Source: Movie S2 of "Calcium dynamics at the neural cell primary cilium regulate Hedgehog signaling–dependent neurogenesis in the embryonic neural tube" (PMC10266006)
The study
The authors use Xenopus laevis embryos, and neural cells dissociated from them and cultured, to study calcium signals at the primary cilium, Sonic hedgehog signalling, and the change from neural stem cell to neuron.

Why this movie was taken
It belongs to a set of recordings in which calcium in the cell body and in the primary cilium is followed at the same time in living cultured cells. The cells co-express two reporters from injected mRNA: GCaMP6s in the cytosol, and 5HT6-mCherry-GCaMP6s, which is targeted preferentially to the primary cilium. GCaMP6s is green and brighter when calcium rises; only green is visible in the frames supplied, not the mCherry reference. Single panel, swept-field confocal microscope. The methods give 3.3 to 5 images per second for calcium imaging, but the frame interval of this file, its scale, the embryo stage, and whether the Smoothened agonist SAG or another drug was present are not stated. There are no labels, clock or scale bar.

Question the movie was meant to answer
How does calcium behave over time in the cell body and in the primary cilium, and how do the two compare?

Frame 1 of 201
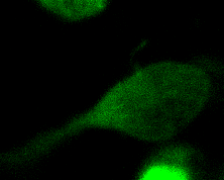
The central cell is a cultured Xenopus neural cell with its calcium apparently near rest. It has taken on a polarised, neuron-like form, its soma tapering into one thick process, and from the flank of the soma projects a short, thin rod that is probably its primary cilium, rising from a small bump where the basal body would sit.

The cilium's volume is tiny and its membrane carries its own receptors and channels. In other cell types, calcium entering there can change without filling the soma, while a large somatic rise can spread in through the ciliary base. Sonic hedgehog signalling also runs through this organelle, via Smoothened, so the experiment asks whether ciliary calcium has its own rhythm or follows the cell body, which can draw on plasma-membrane channels and internal stores.

GCaMP6s is dim and fairly even in the soma, weaker in the broad end, where the nucleus or yolk platelets probably exclude the sensor. The cilium is faint, brightest toward its tip and barely detectable near its base. The neighbour below saturates the signal, from either high calcium or heavy expression. Without the mCherry reference, one frame cannot separate these, so changes over time will be the informative measure.

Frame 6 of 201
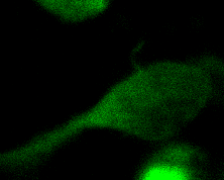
The cell body and cilium both stay near resting calcium, with no transient in either. GCaMP6s in the thick process brightens steadily, while the soma is nearly unchanged and its broad end slightly dims. A local calcium rise in the process is possible, since neurites have their own voltage-gated channels. But the faint structure beyond the broad end also brightens gradually, so a small focal shift is the likelier cause, and I would not call this a calcium signal yet.

The cilium now shows as a bent filament continuous with the bump on the soma, so the earlier gap near its base was probably part of the organelle lying out of focus, not missing sensor. Its outer segment shifts angle from frame to frame without a regular stroke. Primary cilia generally lack the machinery for coordinated beating, so this is probably passive flexing or pivoting at the base, and it makes small changes in ciliary brightness hard to read as calcium.

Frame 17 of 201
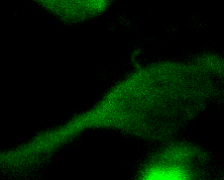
Calcium stays near rest in both the soma and the cilium, with no transient in either and no sign yet that one drives the other. The thick process and the structure beyond the broad end keep brightening slowly while the broad end's lower margin fades. Gain in some parts and loss in others fits continued focal drift better than a calcium rise spreading through shared cytoplasm.

The cilium keeps bending irregularly: its outer segment folds over, straightens, then folds again into a short hook, while its base stays anchored on the soma. Its reach is now shorter, but this is probably curling or tilting out of the focal plane. Ciliary disassembly in other cells usually takes minutes to hours and would not alternate with re-extension. The shaft now glows fairly evenly down to its base, so the earlier bright tip was probably an effect of orientation, not a standing calcium gradient.

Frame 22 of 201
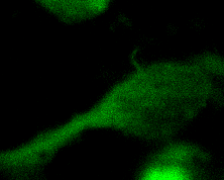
The soma and the process probably raise their calcium a little, while the cilium stays at rest. GCaMP6s climbs by roughly a tenth across the soma and by nearly a quarter in the process, while the structure beyond the broad end holds or dims slightly. The early focal shift has by now nearly ended: in the mCherry recording of this same cell (Movie S1), the cilium and the reporter-bearing spots in the soma hold almost steady in place and brightness. Focus alone therefore explains this rise less well than it explained the first frames. A slow, weak influx through somatic or neurite channels, or a small release from stores, would fit, and no sharp pulse appears.

The cilium opens its short hook within about two frames, stands straighter, then settles into a shallow bend with its base still anchored. That quick recovery supports passive flexing over disassembly, and its GCaMP6s stays level with its mCherry as it bends, so there is no sign here that bending admits calcium.

A small dark spot becomes clearer at the lower edge of the process. It is probably a yolk platelet or vacuole that excludes the cytosolic sensor, since Xenopus embryonic cells carry yolk, though a gap beside a thin lamella would look similar.

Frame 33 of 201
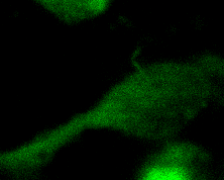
The cell body's weak calcium rise peaks and turns down, with no sharp pulse in the soma and no transient in the cilium. GCaMP6s is highest in soma and process about three frames into this interval, then falls by roughly a tenth in the soma and a sixth in the process, and the structure beyond the broad end dims too. Pumps and stores clearing calcium would do this. Photobleaching and focal drift fit less well: the separate neighbour above keeps its signal, and the mCherry of the cilium and of the spots in the soma stays level.

The cilium changes from a smooth curve to a sharper bend near mid-shaft, its outer half tilting back over the soma while its lower half keeps nearly the same angle. Flexing is therefore concentrated along the shaft this time, not at the base, probably a passive response to fluid motion or Brownian forces. Neither the shaft nor the adjoining cytoplasm brightens as the bend sharpens, so this bending triggers no detectable calcium entry.

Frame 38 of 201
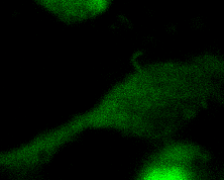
The cell body keeps lowering its calcium after the weak rise. GCaMP6s falls by about a tenth in the soma and by a fifth in the process within five frames, dimming nearly in proportion across both. A slow, low-amplitude calcium fluctuation returning to rest, through pumping out or store uptake, is now the simplest reading. Photobleaching cannot explain a rise followed by a fall, the upper neighbour keeps its signal, and the mCherry cilium and somatic spots show no focal shift.

The cilium follows this fall little if at all. Its GCaMP6s relative to mCherry stays near its resting level, though a change this small would be hard to detect in so thin an organelle. Its sharp mid-shaft kink relaxes into a smooth curve, then the tip curls over into a hook while the base stays put. This reversible bending suggests that the earlier kink was elastic deformation, not a lasting break in the axoneme, and again no ciliary calcium rise accompanies it.

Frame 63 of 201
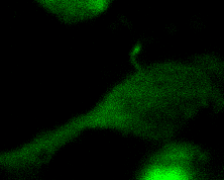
The cilium now produces its first clear calcium transient, without a matching pulse in the cell body. Its outer segment stays faint through several bends, then GCaMP6s there more than triples relative to mCherry within two frames, while the mCherry itself stays level. Tilting or folding of the tip therefore cannot explain the jump. The lower shaft rises by only about a third, in step with the outer part, and the cytoplasm at the base shows no hotspot.

A somatic rise spreading outward should have filled the base first, so calcium more likely enters through channels in the ciliary membrane, or is released locally, near the tip. The organelle's tiny volume makes this plausible: in other cells a cilium of about 0.5 fL was estimated to gain tens of micromolar from a few openings of its polycystin channels [PMC4922860].

The soma has drifted lower before this. The process brightens and dims again over about 12 frames, with a weaker echo in the soma, and is back at rest several frames before the cilium fires, so it offers no obvious trigger. The soma starts to brighten slightly only as the ciliary signal appears.

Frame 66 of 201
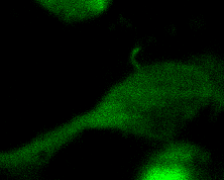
The cilium begins clearing its calcium transient: GCaMP6s in the outer segment peaks about one frame into this interval, then falls by roughly a quarter relative to mCherry, leaving it still more than twice its resting level. Calcium could be pumped out across the ciliary membrane, bound by buffers or diffuse into the soma. GCaMP6s itself releases calcium slowly, so the true fall may be quicker than the fading suggests. The outer segment also curls into a smooth arc, but its mCherry stays level, so tilt contributes little to the loss.

The soma brightens as the ciliary signal falls, by about a third since just before the ciliary event and by more in its broad end, while the mCherry and the separate neighbour do not change. This is probably a real, slow somatic calcium rise. Calcium spilling from so small a cilium is an unlikely cause, because it should appear first and strongest at the ciliary base, and the cytoplasm there rises only with the rest. The two started within a frame or so of each other, however, so weak coupling, or a shared trigger, cannot be dismissed from one event.

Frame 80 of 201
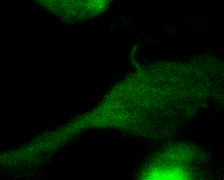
The cilium clears most of its calcium while the soma's slow rise runs its course behind it. GCaMP6s in the outer segment halves its peak elevation by about frame 68, then trails down until the shaft is nearly uniformly dim, slightly above rest. The hooked tip opens and the cilium stands up into a shallow curve with its mCherry level, so the fading is a real fall in calcium. If each frame is one acquisition at the stated rate, this tail lasts about 3 to 4 seconds, a pace that GCaMP6s's own slow calcium release could partly set.

The soma keeps brightening until about frames 71 to 74, nearly half again above its level before the ciliary event, then loses about half of that gain. The whole soma rises and falls with little change in outline, the process takes only a small part, and the mCherry and separate neighbour hold steady, so this is probably a weak somatic calcium wave lagging the ciliary peak by about ten frames. The lower ciliary shaft stays slightly raised through it. The cytoplasm at the ciliary base shows no separate hotspot, so the cilium is not visibly its source.

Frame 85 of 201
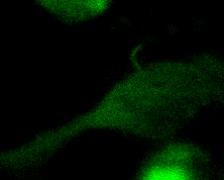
The cell body sinks back toward rest while the cilium, in the last frame, may be starting to raise its calcium again. GCaMP6s falls by about a sixth in the soma and a quarter in the process. Its mCherry spots and the upper neighbour change little, so clearance of the earlier somatic rise is likelier than a focal shift or bleaching.

The cilium holds its faint level until frame 85, when its whole shaft brightens and looks crisper. Relative to mCherry the gain is about half in the outer part and a quarter in the lower part, larger than the usual frame-to-frame flicker. The tip is bending a little as it appears, but mCherry does not rise with it, so orientation or focus is a weak explanation. A single frame cannot show whether this is a transient.

The two compartments therefore do not move together: the cilium rises slightly as the soma falls. The base of the cilium stays anchored and as dim as the surrounding cytoplasm, so there is still no sign of calcium passing in either direction.

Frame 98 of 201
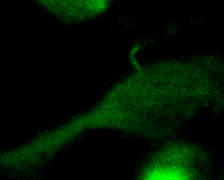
The cilium fires a second, much larger calcium transient while the cell body is falling. GCaMP6s jumps along nearly the whole shaft, mostly within one frame, and peaks over frames 87 to 89 at six to seven times its earlier level relative to mCherry, highest in the outer third. The mCherry hardly changes, so the jump is calcium and not tilt, focus or a distal excess of reporter. The excess halves in about five frames, yet at frame 98 the shaft is still over twice its earlier level. A fast rise and slower fall suggest a brief opening of ciliary channels or local release, followed by clearance and slow unbinding from the sensor.

Outer and lower shaft fade in nearly the same proportion, so the fading does not show calcium draining through the base. The cytoplasm just beneath the base gains about a tenth at most, no more than glow from the bright shaft could give.

The soma falls through the ciliary peak to its lowest level so far near frame 92, then it and the process rise again. Here the cilium's rise cannot have come from the soma. The later somatic rise could be weak delayed coupling, or one more of its slow fluctuations. Two events suggest the cilium is intermittently active, though not yet rhythmic.

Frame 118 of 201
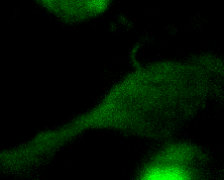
The cilium finishes clearing its second calcium transient and comes close to rest, while the soma completes another slow rise and fall. The GCaMP6s signal left in the outer half fades over the first ten or so frames, then the shaft stays faint. The curve opens a little and closes again without brightening, so bending again brings no detectable calcium entry. The slow tail fits pumping, diffusion and slow unbinding from the sensor.

The soma and process peak around frames 102 to 103, the soma about two fifths above its low during the ciliary event, then decline. The mCherry spots stay fixed, so this is probably a weak calcium fluctuation like the one that followed the first ciliary event. Its lag is again about 15 frames or less, but similar somatic rises earlier had no ciliary event before them, so coupling stays unproven.

In the last two frames a different pattern begins: GCaMP6s brightens along the soma flank near the ciliary base and in a bulge on the upper edge of the process, with a slight rise beyond the broad end, while the soma's interior stays level. The cilium is already dim and its mCherry unchanged, so this is probably local calcium in a thin band beside the soma, not overflow from the cilium and not a new focal plane.

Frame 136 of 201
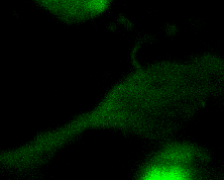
The narrow band beside the soma completes a small calcium rise, and neither the cilium nor the soma's interior joins it. GCaMP6s along the flank, the bulge on the process and the structure beyond the broad end peaks around frames 119 to 123, then fades together. The mCherry spots keep their place and brightness, so focal drift is a poor explanation. The band may be a thin process of another cell lying along this one, since its signal does not spread inward, or a local calcium rise near this cell's own surface. The soma meanwhile sinks slowly by about a quarter, probably by further clearance.

The cytoplasm or process beside the ciliary base brightens by nearly half at the peak, yet the lower ciliary shaft does not rise. If that calcium belongs to this cell, it does not readily enter the cilium, though the change is modest.

The cilium keeps a faint, fairly even shaft as it opens and curls again. When curled, it seems to continue as a very faint arc beyond the visible tip, probably a distal segment lying out of focus. If so, a small signal confined to the tip could be missed. Its quiet spell after the second transient fits intermittent activity, with intervals still too few to call rhythmic.

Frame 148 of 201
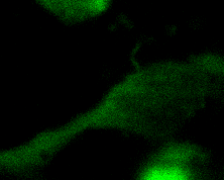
The cilium stays near rest with no third calcium transient, while calcium in the process and in the band beside the soma probably recovers slowly. GCaMP6s rises by about half in the process and by a third along the flank, and the structure beyond the broad end also brightens by two thirds, while the soma's interior gains little. No spreading front is visible. The mCherry of the cilium and somatic spots stays level, so a moving focal plane is not the likely cause. The cilium has now been quiet for more than twice the interval between its two onsets, so its activity looks sporadic rather than regularly paced, unless an event was missed in the very faint arc that still lies beyond the visible tip.

This recovery follows no ciliary event, which further weakens delayed cilium-to-soma coupling as the cause of the rises after the earlier transients.

The cilium's smooth curve becomes a shallow kink in its lower shaft without brightening, so bending again admits no detectable calcium.

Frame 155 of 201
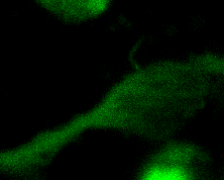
The cell body raises its calcium slightly again, with no transient in the cilium. GCaMP6s in the process and adjoining soma flank creeps up, the process by about a third by the last frames, brightening broadly without a front travelling along it. The soma itself gains about a tenth. The mCherry spots in the cell do not move or change, so a weak calcium rise in the process and cell body is likelier than focal drift. The cilium does not share the gain; if anything its shaft looks slightly fainter, which suggests that so small a somatic rise does not readily fill it.

The cilium holds its kink in the lower shaft throughout, unlike the earlier bends that relaxed within a few frames, while its visible outer segment reaches slightly farther from the soma. That probably brings into focus part of the faint distal arc noted before, and this stretch shows no hidden calcium signal. A sustained bend, like the brief ones, therefore appears not to open a detectable calcium entry.

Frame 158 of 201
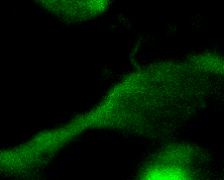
A fast calcium rise begins in the narrow band along the cell, while the cilium stays at rest. Within three frames GCaMP6s climbs by about a third along the soma flank, and by half in the bulge on the process and in the structure beyond the broad end, all together. The process gains too, but the soma's inner part and broad end hardly change. The mCherry of the cilium and somatic spots stays level and the separate neighbours do not follow, so a shifting focal plane cannot easily produce this. The pattern repeats the small band rise of about 40 frames ago. A thin process of another cell running alongside would explain why distant points rise in step and the soma's interior does not; a local rise near this cell's surface is the alternative.

The cilium does not share the gain, and its base shows no hotspot of its own where it joins the brighter flank. Its kink rounds into a smoother curve and then sharpens again as the outer segment swings more upright, all within three frames. The kink is therefore less fixed than I suggested, and passive flexing still explains it without any detectable calcium entry.

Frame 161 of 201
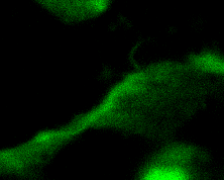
The band along the cell continues its calcium rise, now strongly, with no transient in the cilium. GCaMP6s concentrates in a narrow strip along the soma flank and the upper edge of the process. The bulge there reaches more than twice its level of six frames ago, and so does the structure beyond the broad end. A small detached patch beside the flank brightens in step. The soma's broad end dims slightly instead. Calcium free in this cell's cytoplasm should spread inward within so many frames, so the strip is probably a thin process of another cell lying along this one, with the bulge as a swelling on it, though a signal confined near this cell's own surface is possible. The mCherry landmarks stay fixed and the dark inclusion keeps its contrast with the cytoplasm, which argues against a change of focus.

The cilium stays faint beside this brighter flank, although the signal next to its base is up by about two thirds since frame 154. Calcium is therefore not visibly passing into it. Its shaft sharpens into a bend and then rounds into a smooth arc without brightening, again consistent with passive flexing.

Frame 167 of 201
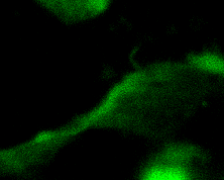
The band along the cell reaches its calcium peak and starts to fall, and the cilium again does not respond. GCaMP6s in the bulge, the flank and the structure beyond the broad end peaks together at frames 164 to 165, two to three times the level before the rise, then loses up to a fifth in two frames. That shared timing at well separated points fits one excitable structure, probably a thin process of another cell, better than separate microdomains or a thicker patch passing through focus. The process as a whole and the soma's broad end lose signal meanwhile, so the soma does not take up this calcium.

The dark inclusion stays visible beside the bulge and only looks fainter as the process around it dims, and the mCherry spots hold their place, so the focal plane is probably steady.

The cilium keeps a bend in its lower shaft and shows slightly less of its tip, probably because the tip tilts out of focus. Its outer segment looks at most marginally brighter, far short of the earlier transients, and its base shows no hotspot of its own, so this is not a third event.

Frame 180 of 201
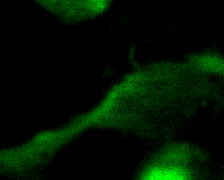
The band's calcium falls in steps, while the cell's own soma and cilium stay quiet. GCaMP6s in the bulge, flank and structure beyond the broad end holds a shoulder through about frame 176, with small renewed rises, then drops faster, all three together. Repeated small influx or release against steady clearance would give such a shoulder. The soma and the process change little, so the cell evens out because the band loses its prominence. Nothing travels into the soma's interior. The mCherry landmarks remain fixed, so a returning focal plane is not needed. The speck at the broad end's margin carries the mCherry reporter and stays in place, and its flickering says little about focus.

The cilium swings its outer segment more upright above the lasting lower bend, with no brightening and no hotspot at its base. Nearly four times the interval between its two onsets has now passed since the second, which supports sporadic ciliary activity over a regular rhythm. What limits it, perhaps rarely opening channels, cannot be read from this movie.

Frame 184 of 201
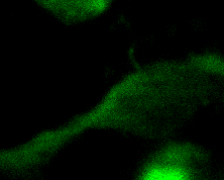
The band's calcium keeps falling quickly, and neither the cilium nor the soma shows a transient. GCaMP6s in the bulge, the flank and the structure beyond the broad end drops by a fifth or more within four frames, as calcium is cleared, while the soma's interior hardly changes. The separate upper neighbour also looks slightly dimmer, but by far less, and the mCherry spots stay level, so bleaching or a focal shift could account for only a small part.

The cilium does not share this dimming: its shaft stays about as faint as before while the lower bend rounds into a smoother curve, so that bend is still elastic. A small spot near its tip looks brighter in the last frame, but this is within the flicker and the visible tip is slightly shorter, so it may be the tip tilting. With no hotspot at the base, nothing suggests calcium passing between cilium and soma.

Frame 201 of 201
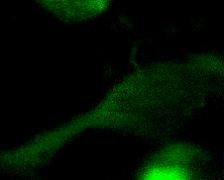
The cell ends the recording quiet in both soma and cilium. GCaMP6s in the flank, the bulge and the structure beyond the broad end completes its decline to about the level before the large band rise, with only minor ripples, and the soma sinks a little further. The upper neighbour also dims slightly, so slow bleaching may contribute, but the mCherry spots hold their place and brightness, which leaves little room for focal drift.

The cilium keeps its faint shaft while the signal beside it fades. Its lower bend sharpens and the outer segment swings upright, with no brightening and no hotspot at the base, so flexing again admits no detectable calcium.

Across the movie, this cilium raised its calcium twice, each time without a comparable somatic transient, then fired no third event in the 115 frames after the second onset. That supports local, sporadic ciliary signalling. The soma made slow rises and falls of up to about half its level, on a time course unlike the cilium's. Because it never fired a large, fast transient, the movie cannot show whether one would invade the cilium.

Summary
The cilium is a tiny compartment joined to the soma at its base, so a small calcium influx or local release can raise its calcium steeply while the much larger cell body dilutes any leak. Over 201 frames (40 to 60 s if each is one acquisition), this cultured Xenopus neural cell's cilium produces two calcium transients. In the first, from frame 62, GCaMP6s in the outer segment more than triples within about two frames and is nearly back by frame 80. In the second, nearly the whole shaft jumps between frames 85 and 86, reaches six to seven times its earlier level, halves its excess in about five frames and is near rest by frame 118. The mCherry reference of the same cell (Movie S1) stays level through both, so neither is tilt or focus. Pumping, diffusion and slow unbinding from GCaMP6s could shape the fall. The soma fires no sharp pulse but rises and falls slowly by up to about half (peaks near frames 25, 73 and 102). After an early focal shift over the first 15 to 20 frames, the mCherry landmarks hold steady, so these are probably weak calcium fluctuations. A narrow band along the flank and process, with the structure beyond the broad end, rises two- to threefold from frame 155, peaks at 164 to 165 and fades by about 187. It is probably a neighbouring cell's process or a local surface signal. The cilium flexes irregularly throughout and fires no third event.

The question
The movie answers largely, for one cell. Ciliary calcium rises within a frame or two, falls over seconds, twice and sporadically (onsets near frames 62 and 86), while somatic calcium changes slowly and weakly. The cilium can therefore signal without the cell body: during the larger second event the soma is falling, to its low near frame 92. Frame 98 still shows the shaft over twice its earlier level, and frame 158 shows it dim again. A slow somatic rise follows each ciliary event, but similar rises occur without one, and no signal visibly spreads from the base, so coupling is unproven. Two events cannot establish a rhythm. The soma never fired a large transient, so the movie cannot show whether one would invade the cilium.

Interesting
1. The outer shaft brightens most in both events, even relative to mCherry, so distal enrichment of the reporter does not explain it. Calcium may enter or be released mainly distally. Outer and lower shaft then fade in similar proportion, so drainage through the base is not shown. Confidence: moderate for distal predominance, low for its cause. Test: faster simultaneous two-channel line scans along the shaft, with mapping of ciliary channels.

2. Repeated bending, including a kink sustained around frames 148 to 155, brings no detectable calcium rise. These passive bends may be too weak to gate channels, or this cilium may not be mechanosensitive. Confidence: moderate for the lack of response, low for its cause. Test: controlled deflection by flow or optical tweezers during ratio imaging.

3. Around frames 160 to 165 the signal beside the ciliary base is about two thirds higher than at frame 154, yet the cilium stays at rest, and during the cilium's own events the base shows no hotspot. Either calcium crosses the base poorly at these levels, or the bright band belongs to another cell. Confidence: moderate that no large spillover occurs, low for which explanation holds. Test: label single cells with different sensors, then uncage calcium in the soma and separately in the cilium.

